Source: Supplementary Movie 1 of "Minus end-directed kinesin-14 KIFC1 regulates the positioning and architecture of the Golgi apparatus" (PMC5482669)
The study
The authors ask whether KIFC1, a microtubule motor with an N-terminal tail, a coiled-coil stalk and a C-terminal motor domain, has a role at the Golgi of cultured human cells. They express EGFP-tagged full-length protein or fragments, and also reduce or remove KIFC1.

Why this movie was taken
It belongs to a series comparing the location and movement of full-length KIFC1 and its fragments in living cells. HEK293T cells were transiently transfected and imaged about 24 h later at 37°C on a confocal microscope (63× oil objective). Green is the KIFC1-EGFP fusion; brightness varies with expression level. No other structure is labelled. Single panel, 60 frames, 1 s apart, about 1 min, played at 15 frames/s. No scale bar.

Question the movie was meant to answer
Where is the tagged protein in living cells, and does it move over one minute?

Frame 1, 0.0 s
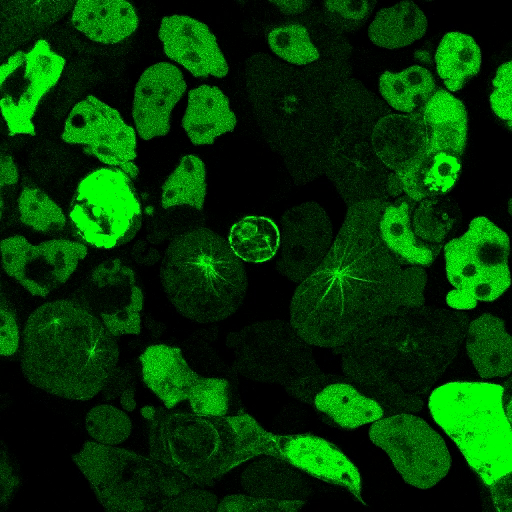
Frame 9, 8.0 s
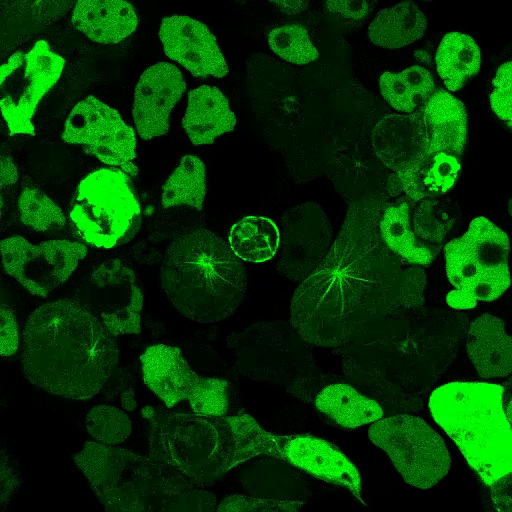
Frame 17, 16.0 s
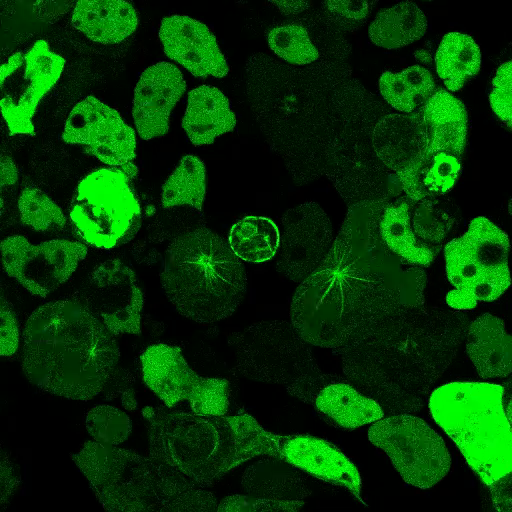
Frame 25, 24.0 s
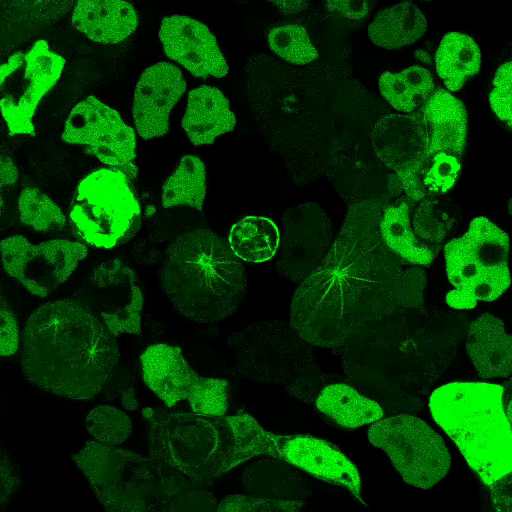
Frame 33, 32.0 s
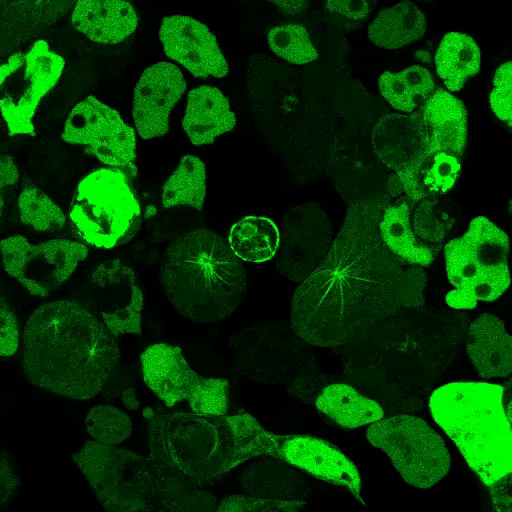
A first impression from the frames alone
The dimmest cells lack nuclear KIFC1, although low expression should be easiest to import. Frames: several large cells hold dim KIFC1-EGFP throughout, with a central focus or aster and no bright nucleus, while most neighbours are strongly nuclear. Some of the weakest are flat and angular, not rounded. Knowledge: the tail carries an import signal, and import should saturate at high expression, not low. Inference: these cells may have open nuclei, where envelope breakdown dilutes a nuclear pool through the whole cell and makes it look dim. That would make the mitotic fraction unusually high and suggest arrest. Alternatively, they are interphase cells that do not import or retain KIFC1, perhaps because of cell-cycle regulation or microtubule tethering. The notes record dim cells but do not explain why dimness and missing nuclear signal go together.

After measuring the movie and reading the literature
Dim cells without bright nuclei are probably dividing
Six large, faint cells in this movie lack the bright nucleus of their neighbours, most likely because they are dividing and the motor protein has spread out of the opened nucleus, but no DNA or nuclear-envelope marker was filmed to prove it.

First, what cannot be tested: there is no DNA, lamin or mitotic marker, one optical plane and one minute. Open mitosis is therefore an inference, and arrest is untested.

What is seen. Six large cells hold diffuse KIFC1-EGFP with a focus or aster and no bright nucleus (6 of 6). Their median level is 0.27 of that in 18 nuclear bodies (95% 0.17-0.43), with about three times the area. Drift, bleaching and repeated frames do not explain it. The broader rule, that the dimmest cells lack nuclear KIFC1, fails: 3 of 18 nuclear bodies are as dim as aster cells, one with clear nucleolar holes at 25.5. Three still dimmer bodies could not be assigned. The filament cell has a visible nuclear outline and does not belong.

Is there a hidden nucleus? A nucleus-sized window finds none strongly bright or dark: lowest ratios are 0.68-0.89, against 0.05-0.44 for excluded nuclei in the ΔN movie. The same window misses the filament cell's nucleus, so a nucleus equal to its cytoplasm would escape.

Does dilution suffice? Level times area does not differ (ratio 0.74, p=0.67), but the interval is 0.47-1.86. Dilution fits; equal protein amount is not shown.

Mitosis is favoured at about 70%. Foci are paired in 3 of 6 cells, single in two and ambiguous in one. In the motor-less ΔC movie, one dim, irregular cell has an unmistakable bipolar spindle, so an angular shape does not rule out mitosis. The paper itself says Movie 1 shows KIFC1 on mitotic spindles.

Evidence the other way is real. Flat1's dark ring lies within that cell's own variation; round1 has a round, partly dark patch; and the paper's Figure 6A shows endogenous KIFC1 outside the nucleus in untreated HEK293T cells, although Figure 1C shows it inside. A 293T paper from 2019 also cites mostly cytoplasmic KIFC1 before mitosis. Interphase cells that fail to import or retain it remain possible, especially the elongated aster cell.

The nearest opened paper reports HSET confined to the nucleus through interphase, and faster G2/M on overexpression. Release from importin in mitosis and spindle and aster labelling are also published. What is left is a small caution: per-pixel brightness in such movies is not a measure of expression when cells may differ in cell-cycle stage.

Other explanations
1. Interphase cells that do not import or retain KIFC1, or hold it on microtubules: about 17% overall, highest for elong (about 35%). For: angular shapes; long bundles in elong; ΔC labels asters without a motor; Figure 6A control cells have dark nuclei and cytoplasmic endogenous KIFC1, although Figure 1C shows it nuclear. Against: no strongly dark nucleus in 6 of 6. A nucleus equal to cytoplasm is not excluded.
2. Optical section above or below an interphase nucleus: about 8%. For: single plane, overlapping cells. Against: paired foci in 3 of 6. No z-stack.
3. Golgi or centrosome accumulation in interphase: about 3%. Against: radiating fibres, paired poles. No Golgi marker.
4. Low expression itself prevents import: about 2%. Against: dn305 (25.5) is a clear dim nucleus, and dim nuclear bodies occur in Movies 2 and 6.
5. Drift, bleaching or repeated frames: under 1%. Compression still limits faint texture.

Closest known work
Nearest, PMC4467423 (opened by search terms): HSET (KIFC1) 'conspicuously confined to the nucleus throughout interphase' in HeLa; cites Ran/importin sequestration of XCTK2; HSET-GFP raises phospho-H3 and speeds G2/M. Same protein and nuclear-in-interphase logic; no comparison of brightness and localization. Left as new here: only the count of six dim cells and the per-area comparison, not a new mechanism.
PMC6765185 (opened): importin-α1 phosphorylation releases KIFC1 for spindle targeting. Mechanism, no brightness.
PMC6037785 (opened): EGFP-HSET on mitotic spindles, and on asters after nocodazole, HeLa. Same structures; drug used.
PMC6534603 (opened): 293T; says NLS mutants accumulate in cytoplasm and that KIFC1 is mostly cytoplasmic until before mitosis, citing others. This goes against nuclear-throughout-interphase and supports rival 1.
PMC5778756 (abstract only): human flat mitotic cells, tubulin concentration falling after the nuclear compartment dissolves. Similar dilution idea, other protein.

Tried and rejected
Top-hat count of foci in all movies: picked cell edges (156, 94, 111, 86, 84 hits), so dropped; absence of asters in the Tail movie rests on eye only. Chromosome ring around flat1: within that cell's own variation, no weight. Nucleus-sized scan: finds no strong nucleus in 6 of 6 but also misses the filament cell's visible one, so only a one-sided test. Equality of integrated signal: not established, interval 0.47-1.86. Watershed outlines of q50, q180 and round2 leaked. A saturated round cell with a dark irregular interior could be a bright mitotic cell, which would break the dimness link; saturation prevents judging.

